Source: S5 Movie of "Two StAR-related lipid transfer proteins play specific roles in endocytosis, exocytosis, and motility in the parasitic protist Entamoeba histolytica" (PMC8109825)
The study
E. histolytica is a single-celled gut parasite that can take in live host cells by nibbling off pieces (trogocytosis) and dead cells whole (phagocytosis). The authors silence or overexpress two START-domain lipid transfer proteins, EhLTP1 and EhLTP3, test what this does to uptake, secretion and movement, and film the tagged proteins in living amoebae.

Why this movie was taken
It belongs to a set of live recordings of each tagged protein, in amoebae alone or given live cells, dead cells or fluid dye. Here, trophozoites expressing GFP-EhLTP3 (green) are mixed with live mammalian CHO cells loaded with CellTracker Blue (blue), as prey for trogocytosis. Single panel, both colours overlaid. Imaged at 35°C on a Zeiss LSM780 with a 63x oil objective. 41 frames; no clock or scale bar is visible in the frames supplied, and the frame interval is not stated for this movie.

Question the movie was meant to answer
Where is GFP-EhLTP3 in the amoeba while it feeds on a live cell, and does its distribution change over time?

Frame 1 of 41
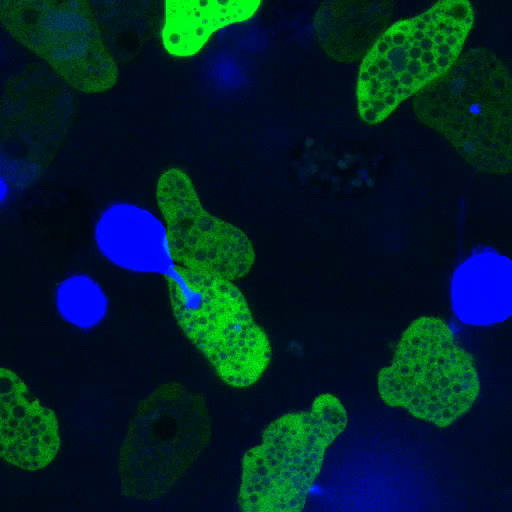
The amoebae are feeding on living CHO cells. A trophozoite grips its prey with surface lectins, then uses actin to draw a piece of it into a narrow tunnel, pinch it off and enclose it in a trogosome, which later matures into a digestive compartment. Each step needs membrane and specific lipids. START-domain proteins such as EhLTP3 can carry lipids between membranes, so the experiment asks whether GFP-EhLTP3 gathers at the feeding site or stays in the cytosol.

The central amoeba is caught mid-bite: a thin neck of CellTracker-loaded CHO cytoplasm runs from the rounded prey cell into it and ends in a swollen tip, still connected. A second amoeba presses against the same prey cell. GFP-EhLTP3 fills the cytoplasm and is shut out of the many vacuoles, whose rims are not clearly enriched. Along the neck it forms a thin lining on both sides, about a fifth brighter than the cytoplasm a few vacuoles away, while the tip has no continuous rim. This could be protein on the tunnel wall, where another amoebic protein, AGCK1, gathers (PMC5524646), or simply a vacuole-free layer. The feeding end is otherwise dimmer than the far end. Expression differs widely between amoebae, so changes are best judged within one cell. Small CellTracker-positive spots inside some amoebae are probably earlier bites.

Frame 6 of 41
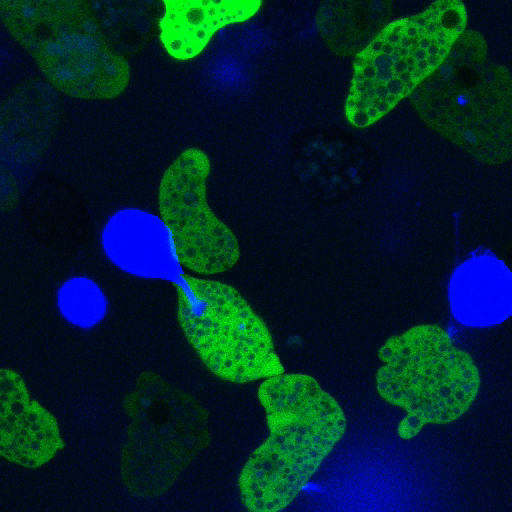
The bite stalls at the stretched-neck stage: the CHO cytoplasm stays continuous from prey to swollen tip, with no lasting lengthening and no scission. Meanwhile the feeding amoeba pushes out a blunt pseudopod at the end facing away from the prey, which narrows to a point and meets a neighbouring trophozoite extending toward it. Prey, neck and tip all shift slightly in that direction while a free CHO cell nearby stays put, so this is not stage drift and the amoeba may be towing its meal. Pulling by actomyosin could help thin the neck, but rearrangement of the touching cells would look similar.

GFP-EhLTP3 enters the new pseudopod and looks bright there, probably because this clear cytoplasm excludes vacuoles and so holds more soluble protein per volume. A similar bright band crosses the bend of the neighbour, far from this bite, although that cell is not a clean non-feeding comparison: a CellTracker-positive strand from an out-of-focus CHO cell reaches its edge. The GFP lining still runs along both sides of the neck, slightly brighter than the nearby cytoplasm but well below the clear pseudopod, and the tip has no rim. So any recruitment of EhLTP3 to the tunnel is modest.

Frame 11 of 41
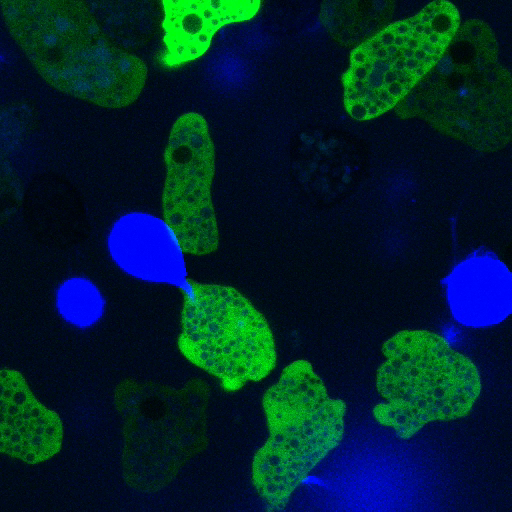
The amoeba's bite shortens in view without a clear sign of completion. The swollen tip fades first, leaving a brief haze of CellTracker, and the visible neck then shrinks to a stub near the amoeba's edge. No separate, bright trogosome appears deeper in the cell. The tip probably moved out of the focal plane, although CHO cytoplasm slipping back into the prey, or scission out of focus, would look similar. The prey stays attached and drawn to a point, so the grip persists.

Meanwhile the feeding amoeba pulls back from its neighbour, rounds up and pushes out a blunt, vacuole-free protrusion on its flank, then a smaller one at its far end. The rapid appearance of the first suggests pressure-driven blebbing, common in *Entamoeba*. GFP-EhLTP3 fills both brightly, supporting the earlier idea that vacuole-free cytoplasm simply holds more soluble protein, though cortical enrichment is not excluded. The lining persists on both sides of the neck stub and closes over its fading inner end, about a quarter brighter than cytoplasm farther away but still far dimmer than the blebs. That fits a sleeve around a tunnel tilting out of the plane. The second amoeba straightens while still touching the prey, without visibly biting.

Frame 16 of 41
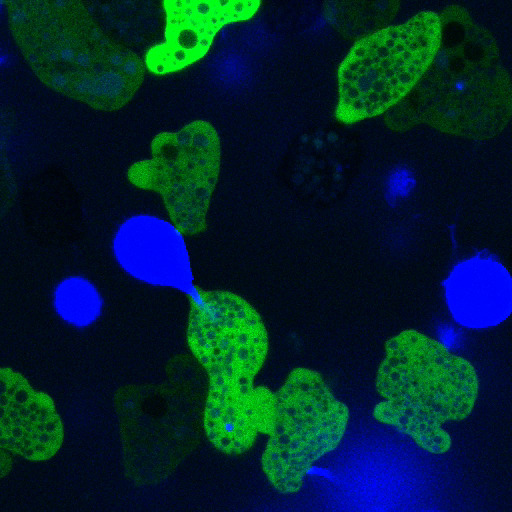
The feeding amoeba turns its small far-end bleb into a large lobe, pouring cytoplasm away from the prey while its other end keeps its grip. The bleb first swells clear and bright with GFP-EhLTP3, then dims toward the level of the cell body once vacuoles flow in. That sequence strengthens the view that this brightness is soluble protein in vacuole-free cytoplasm, not lasting recruitment to the cortex. Rear contraction probably drives the flow. A CellTracker-positive spot sharpens in the body and then appears deep in the lobe, probably one compartment carried by streaming. It may be an earlier bite, since its separation from this neck was not seen.

The neck reappears as a longer, hazy strand inside the amoeba, so the earlier shortening probably owed much to focus, though renewed ingestion is possible. No scission is visible. GFP-EhLTP3 still lines both sides of the short neck and its fading inner end, slightly brighter than the surrounding cytoplasm. The second amoeba narrows its contact with the prey and extends two blunt, clear lobes, again bright without biting, and the feeder's neighbour pushes a clear bleb against the new lobe.

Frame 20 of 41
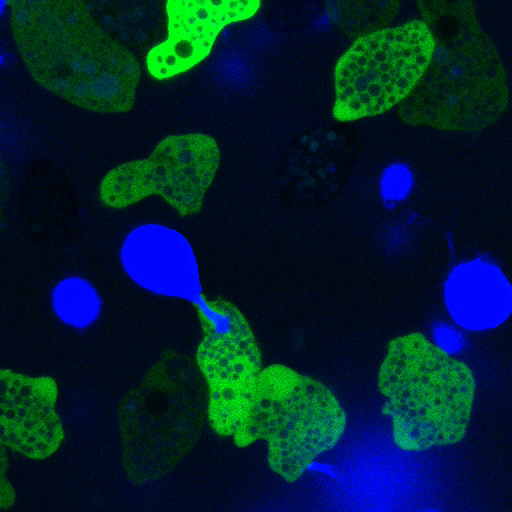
The bite is still unfinished: CHO cytoplasm again runs through the neck into a bulb inside the feeding amoeba. The bulb brightens steadily, most plausibly by returning to focus, though more prey cytoplasm entering is possible. Its continuity makes the hidden scission considered at frame 11 unlikely. The prey shifts slightly toward the amoeba along with the bulb, which fits towing. The separate CellTracker spot disappears at once, probably leaving the focal plane.

The feeding amoeba narrows around the neck, and its vacuoles crowd behind the bulb, leaving the far end clearer and brighter with GFP-EhLTP3. The dim feeding end therefore probably reflects vacuole crowding rather than exclusion of the protein. A thin GFP lining runs along both sides of the neck from its entry and stops short of encircling the bulb. By frame 20 it is hardly brighter than the average cytoplasm around it, so it shows where vacuoles are kept off the tunnel more clearly than any recruitment.

The second amoeba lets go of the prey and crawls away, vacuoles following into its once-clear lobe. The neighbour touching the feeder holds a bright, vacuole-free cap without contacting this bite.

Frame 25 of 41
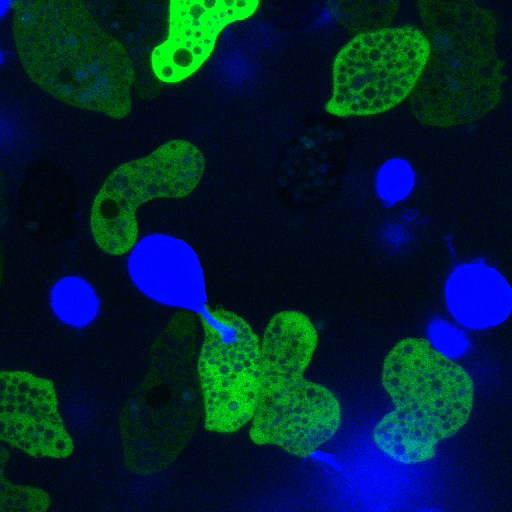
The bite remains unfinished, but the feeder seems to be reeling in its meal: its body shortens and broadens while prey, neck and bulb shift together toward it. Actomyosin contraction could do this, although passive rearrangement remains possible. The CHO cytoplasm stays continuous, with no clear lengthening or scission. The GFP-EhLTP3 lining runs along both sides of the neck and, by frame 25, is about a fifth brighter than nearby cytoplasm, while the bulb still has no continuous rim.

The second amoeba turns back, bending a new lobe around until it reaches the prey's opposite side. A weakly expressing trophozoite also sends a narrow extension up to the neck entry. Chemical cues from the prey might guide both, but random crawling could suffice.

The feeder's neighbour turns its clear cap into a bleb that starts bright, then dims as vacuoles stream in. The second amoeba's tip repeats this, and the weak expresser also starts with a clear tip, so the brightness follows vacuole-poor cytoplasm in several cells, whether or not they hold prey.

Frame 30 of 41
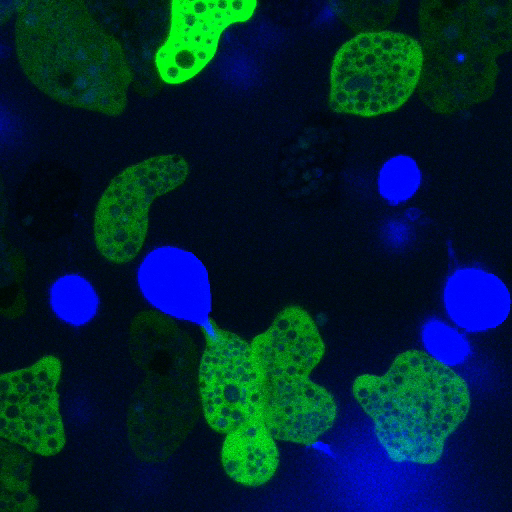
The feeder tries again to move off while holding its prey. A small GFP-EhLTP3-bright bleb bursts from its far end, beside the contact with its neighbour, then swells into a clear sphere and becomes a broad lobe as vacuoles stream in and the brightness evens out. This repeats the frame 16 cycle in the same cell, again fitting pressure-driven flow of cytoplasm with soluble protein. The feeding end tapers toward the prey, which follows, consistent with tension along a held neck.

The bulb fades to haze and the neck shortens to a stub, with no detached trogosome visible. Since this happened before and reversed, loss of focus is likeliest; backflow or hidden scission remain possible. As the neck fades, GFP-EhLTP3 brightens on both sides of it and across the place where its inner end was, again as expected when the focal plane grazes a sleeve around the tunnel. This lining stays dimmer than the new bleb. A broader bright strip along the neighbour contact lies away from the prey and is probably vacuole-poor cytoplasm or cell overlap.

The second amoeba loses contact with the prey, and the weak expresser's extension gives way to a rounded lobe, so neither approach has become a visible bite.

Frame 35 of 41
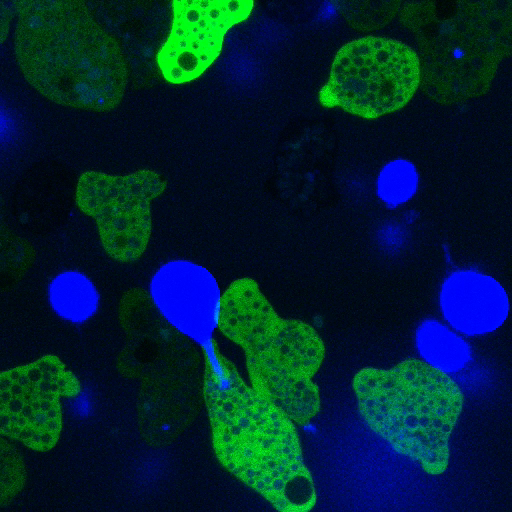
The bite remains unfinished, and the returning neck and bulb make the hidden scission considered at frame 30 unlikely. The feeder pours its body into the far lobe and stretches between leading end and held prey, which follows. The neck reappears longer than the stub, through refocusing or renewed stretching. Streaming also carries a large compartment through the lobe's constriction to the far tip. It lacks both GFP-EhLTP3 and the faint CellTracker-channel glow of the other vacuoles, so it is more likely the nucleus than an endocytic vacuole.

The feeder's neighbour blebs toward the prey, fills the lobe with vacuoles and now touches it, without a visible bite. GFP-EhLTP3 and CellTracker overlap there in a thin crescent, but GFP rises smoothly from the contact into the cell with no peak, so the lobe probably just overlies the prey's curved edge. The weak expresser also comes to lie against the prey, and a compact CellTracker spot appears at its rear, not from any bite seen here.

The second amoeba blebs away from the prey, and a distant trophozoite without visible prey also blebs, both starting bright. At the neck, GFP-EhLTP3 again lines both sides and brightens just before the bulb, by up to about a quarter over nearby cytoplasm, so a modest tunnel signal persists.

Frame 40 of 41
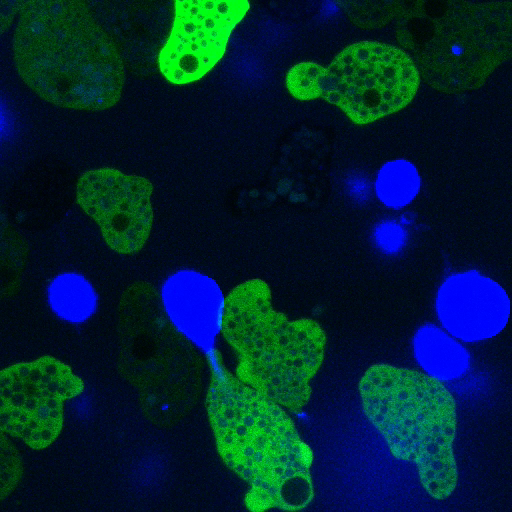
The feeder still holds the prey without finishing its bite. Its neck shortens and the bulb fades to haze, with no detached trogosome, repeating the earlier reversible change, so loss of focus is likeliest. The prey edges closer, as towing would predict, and its cross-section shrinks by about a seventh, through focus, rounding or loss of material. At the feeder's far end, two clear blebs swell on either side of the large dark compartment, probably from pressure breaking through weak cortex. Several other amoebae show one similar body, which favours the nucleus, with GFP-EhLTP3 largely excluded.

GFP-EhLTP3 brightens both blebs. Its lining along the neck, still visible when the bulb begins to fade, is lost against the cytoplasm as the neck leaves the plane. The distant amoeba's bleb stalls, then balloons and fills with vacuoles, again without prey. The neighbour keeps its prey contact and overlap crescent, and the weak expresser stays against the prey, but neither takes a visible bite.

An amoeba without detectable cytosolic GFP streams faintly glowing vesicles into a new lobe. That glow is probably autofluorescence, so faint vesicle signal elsewhere need not be EhLTP3. Through this unfinished bite, the protein looks mainly cytosolic, with at most a modest lining of the tunnel; recruitment at closure remains untested.

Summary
*E. histolytica* grips a living cell, uses actin to draw part of it into a tunnel, pinches it off and digests it; this sequence is known from other work. The frame interval is unknown, so times are frame numbers. By frame 1, the feeder already held a CellTracker-loaded CHO neck ending in a bulb. Neck and bulb faded at frames 11, 30 and 40, and returned after the first two, so loss of focus is likelier than scission. No completed bite was seen. The prey kept its tapered shape and moved with the feeder by about its own width, while a free CHO cell nearby moved about a tenth as far. This is not stage drift; the amoeba probably towed it by actomyosin contraction.

The feeder meanwhile kept trying to move away. Clear blebs swelled at its far end and took in streaming vacuoles, notably at frames 16 and 30, with new blebs at frame 40. A second amoeba left the prey by frame 20, returned by 25 and detached by 30. The feeder's neighbour and a weak expresser lay against the prey by frame 35 and stayed, without a visible bite.

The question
The movie answers the question partly. GFP-EhLTP3 stayed mainly in the feeder's cytoplasm, outside vacuoles. It also lined both sides of the neck, without a continuous rim around the bulb; frames 1, 25 and 35 show this best. The lining was up to about a third brighter than nearby cytoplasm, hardly brighter at all in frames 20–23, and always dimmer than the clear blebs. It may therefore be modest recruitment to the tunnel wall or only a vacuole-free layer. In the companion movie of dead-cell uptake, the same protein is plainly bright at the tips of the phagocytic cup.

Its distribution did change, brightening in new blebs and evening out as vacuoles entered (frames 16 and 30). Amoebae without visible prey did the same (frames 35 and 40). Clear protrusions of the free-GFP control outshine its vacuole-filled body by a similar factor (1.7–2.2, against 1.5–1.9 in the feeder), so bleb brightness needs no recruitment. Recruitment at closure is untested because no scission or new trogosome was seen.

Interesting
1. Amoebae may hold prey on long-lived tethers. Besides the feeder's neck, a CellTracker-positive spike stays at the neighbour's edge in frames 1–40 as that cell moves, and through frame 30 it fans out from an out-of-focus CHO cell. Some bites may stall, perhaps because the prey resists scission. Persistence is clear; the cause is a guess. Timed z-stacks with membrane and actin markers, with or without actin inhibitors, could test it.

2. The tunnel and the bulb may differ. GFP-EhLTP3 lines the neck but not the whole bulb (frames 1 and 25), and as the neck fades the GFP closes over its inner end (frames 11 and 27–29), like a sleeve. AGCK1 also marks the tunnel and not the trogosome (PMC5524646). Confidence is low, because a thin vacuole-free layer would look alike. Filming free GFP, or a second soluble colour in the same cell, during a bite would separate these. Prey contact without biting shows no GFP peak (frames 8 and 35–40).

3. Vacuoles enter blebs after cytosol, suggesting a temporary barrier, perhaps the old cortex left at the bleb neck. The delay is clear; the barrier is speculative. Imaging F-actin with GFP, and blocking myosin, could test whether vacuole entry follows cortex breakdown.

